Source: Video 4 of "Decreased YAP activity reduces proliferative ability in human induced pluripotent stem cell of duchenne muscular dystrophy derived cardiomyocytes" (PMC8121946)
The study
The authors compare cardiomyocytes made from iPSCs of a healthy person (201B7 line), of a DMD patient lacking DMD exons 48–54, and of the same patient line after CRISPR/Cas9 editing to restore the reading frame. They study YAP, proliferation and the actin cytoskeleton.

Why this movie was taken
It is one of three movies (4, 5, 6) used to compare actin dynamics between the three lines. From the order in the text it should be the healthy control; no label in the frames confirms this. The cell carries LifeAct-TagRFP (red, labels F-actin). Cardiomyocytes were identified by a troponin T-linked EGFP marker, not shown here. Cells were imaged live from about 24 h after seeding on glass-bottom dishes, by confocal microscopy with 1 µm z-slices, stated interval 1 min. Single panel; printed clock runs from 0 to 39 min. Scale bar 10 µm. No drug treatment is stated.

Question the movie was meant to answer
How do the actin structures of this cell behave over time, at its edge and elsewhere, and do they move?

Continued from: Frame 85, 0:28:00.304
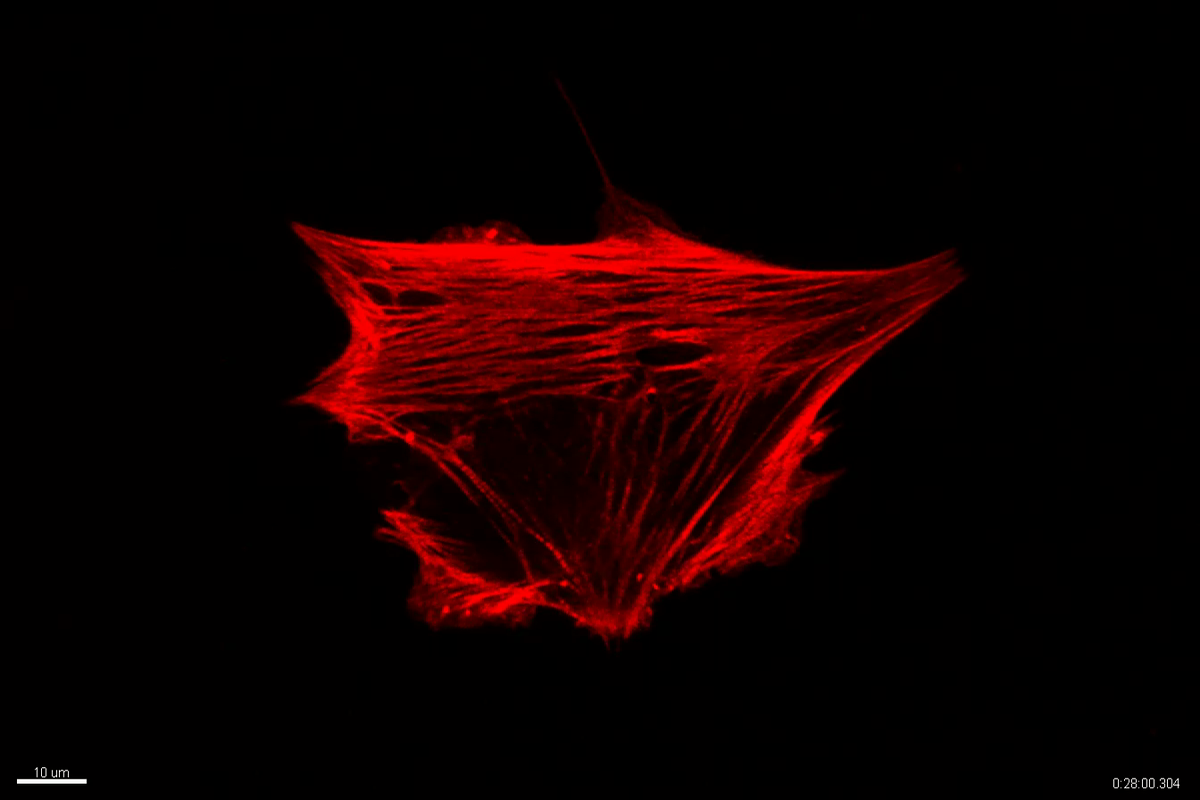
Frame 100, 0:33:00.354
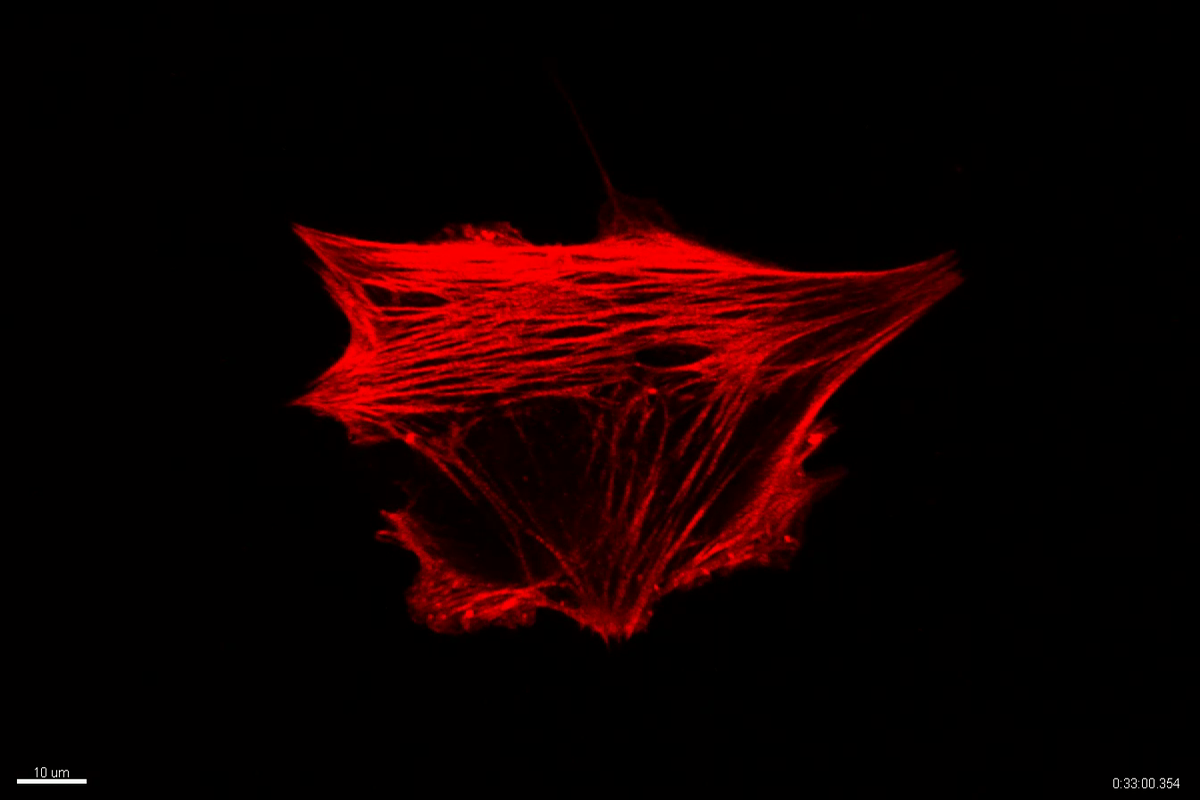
The cell keeps its contractile framework anchored while the flanks beside the apex continue to lose their internal fibres. Compared with 25 minutes, when the main bundles were also bright, those bundles have lost only about a tenth of their signal. The flank beside the lost margin has lost nearly two fifths, and the inner strip of the opposite flank more than half. On the first side, the parallel fibres that pointed toward the apex break down to wisps, leaving a granular actin patch along the edge. On the other, a dark band several micrometres wide now separates the flank from the fan. This is selective disassembly, not simply bleaching or focus, although its trigger is not visible.

The beaded bundle holds its course. It is sharp until about 31 minutes and blurs from 32 while the main bundles and fan sharpen, the same exchange as before, so focus is the likely cause. At about 30 minutes, fan fibres also show beads, so periodic actomyosin is probably not confined to one side. The clump at the bundle's upper end opens into a branched tuft within a minute or two. The rim gap remains and the corners hold without migration.

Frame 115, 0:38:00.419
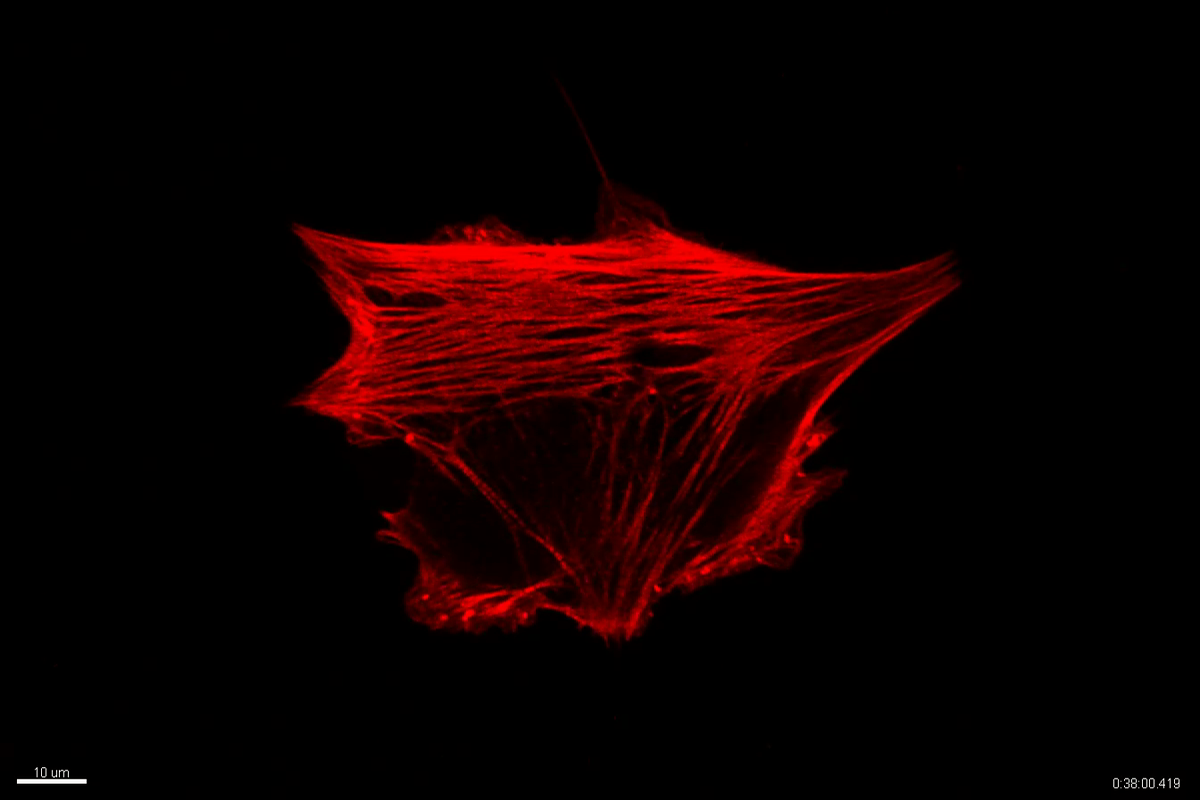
The cell ends this stretch with its framework anchored and its two apical flanks largely emptied of internal fibres. The flank beside the lost margin loses more than a quarter of its remaining signal, and it is now about two fifths below its level at 30 minutes, when focus was similar and the main bundles were no brighter. Only a granular edge and a strap of actin leading toward the apex remain there. The dark band beside the opposite flank changes little now, so loss on that side has nearly run its course. Bright puncta stand out in both flanks.

The beaded bundle sharpens again from about 35 minutes along its earlier course, while the fan and many main bundles dim. This exchange has recurred throughout, so focus remains the likeliest cause, and the bundle's survival supports a lasting periodic structure, still not identifiable as sarcomeric. Folds along the right apical flank become more looped. The thin actin veil at the base of the long process reaches about half a micrometre farther out, probably by local polymerisation. Neither produces sustained advance, the rim gap stays unfilled and the corners hold, so actin turnover here remains uncoupled from migration.

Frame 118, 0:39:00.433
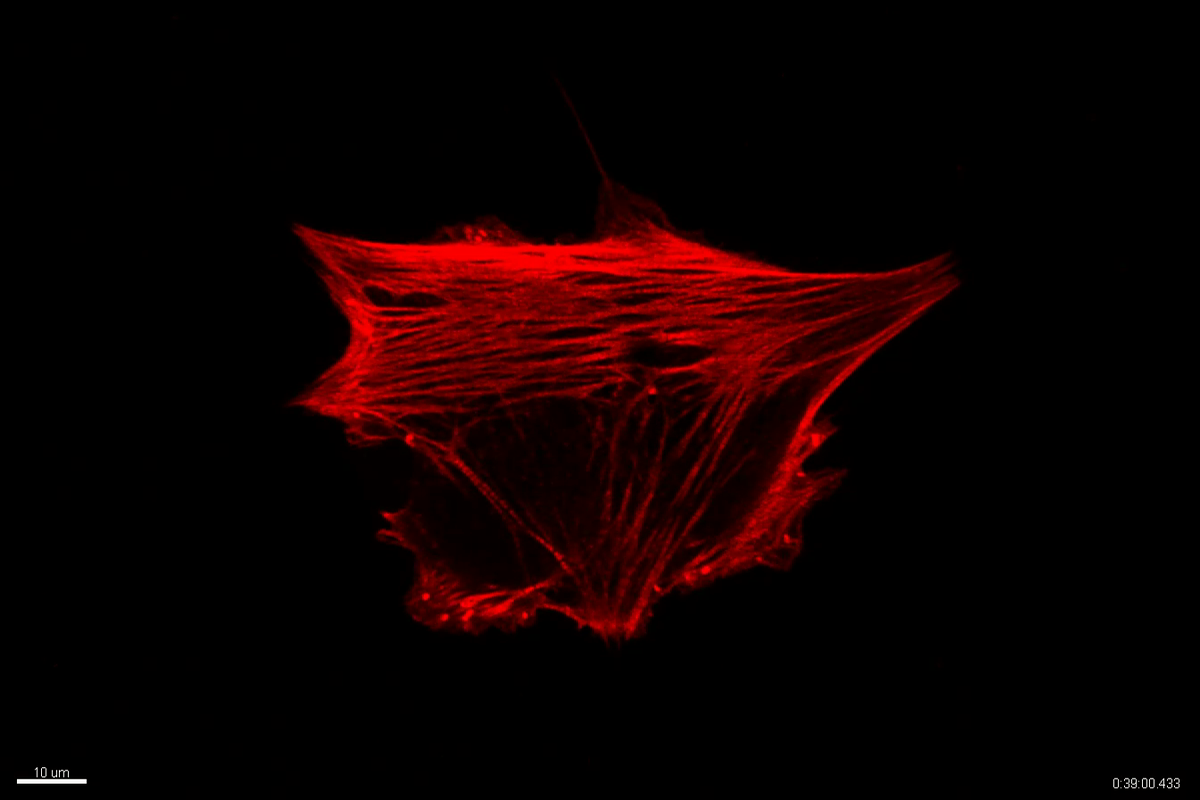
The cell barely changes in this last minute, so its main contractile framework ends the movie still anchored. The corners, concave edges, lens-shaped gap and long process hold position. The beaded bundle beside the lost margin keeps its course and its regular, partly double row of beads, which supports a persistent periodic actomyosin structure. The slight dimming of many main bundles is small enough to be bleaching or focus. Actin in the two apical flanks shifts only subtly, without advance, and the rim gap is still unfilled.

Over 39 minutes, then, the cell's actin does move, partly as local turnover in ruffles, rings and fine strands, and partly as lasting losses: first the rim, then most of the internal fibres of both flanks. The main bundles mostly shift by less than 2 µm, in a shared direction that could include stage drift. They probably stay in place because adhesions balance myosin pull, although neither force nor adhesion was measured. This movie alone cannot say whether that stability depends on dystrophin; that needs the other two lines.

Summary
The cell probably carries its load in long parallel F-actin bundles that pull against anchored corners, while other actin is remodelled or lost around the apex. At 0–6 min, rings and ruffles fringe the apex. They break up or shrink to tufts and knots by about 12 min. Between 12 and 20 min, the margin below the lower left corner loses its F-actin rim, which never refills. A very faint signal still fills the gap nearly to the old outline, so the cell sheet probably remains, without its actin. From about 17 to 38 min, both apical flanks lose most of their inner fibres. At matched focus, 25 to 33 min, the main bundles fall by a tenth, but the left flank by nearly two fifths and the inner right flank by more than half. Bleaching alone cannot explain this.

A beaded bundle beside the lost rim is already present at 7 min, before the loss, and is still there at 39 min. It sharpens at about 7, 15, 21, 30 and 38 min, each time as the main bundles dim, so these changes are probably focal shifts and not reinforcement. Its smooth neighbour does move, sliding about 1 µm toward the gap by 25 min and bowing outward. The span between the upper corners shortens by about 3 µm of nearly 100 µm, through slight contraction or fading tips. Myosin, adhesion and force were not measured.

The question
The movie answers the question partly. Actin structures do move at the edge: ruffles and rings change within minutes (0–12 min), the left rim is lost by about 20 min, and the veil at the base of the long process reaches about 0.5 µm outward by 38 min. Inside, flank fibres disappear and one bundle slides, while the main bundles and beaded bundle keep nearly the same arrangement (compare 7, 20 and 39 min). Most parts shift together by 1–2 µm over 39 min, which may include stage drift, and there is no net migration. Focal shifts limit claims about assembly, and one frame a minute cannot resolve beating or fast flow. One unlabelled cell cannot show a dystrophin effect. The cell of Supplementary Video 2, described as a control, extends and withdraws broad lamellae, so control cells may vary widely; more cells and movies 5 and 6 are needed.

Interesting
1. A bundle with beads about 0.9 µm apart persists beside the lost rim. In human iPSC-derived cardiomyocytes, α-actinin-2 spacing is about 0.5 µm in muscle stress fibres and 1.7 µm in sarcomeres (PMC6307863), so this could be an intermediate or an ordinary stress fibre. I am confident of the beading, but not of its identity or load. Staining α-actinin-2 and non-muscle and cardiac myosin, then cutting the bundle with a laser and measuring recoil, would test both.

2. Flank actin is lost while the parallel bundles survive. Low tension or lost adhesions could make the flanks vulnerable, as could light damage; Lifeact itself can alter stress-fibre dynamics (PMC6397297). I am confident of the loss, but not of its cause. Imaging paxillin with a membrane marker, using traction microscopy, lower light doses and low reporter levels, would separate these.

3. Bright puncta stand out along the flanks later, especially at 28 and 39 min. At least one bright knot formed when a ring-like ruffle filled in at 5–6 min. Others could be actin foci, coated endocytic vesicles or reporter accumulating in lysosomes. I am moderately sure they are real, but fading of surrounding fibres may unmask them. Dextran uptake, a lysosomal dye and phalloidin staining would distinguish these.

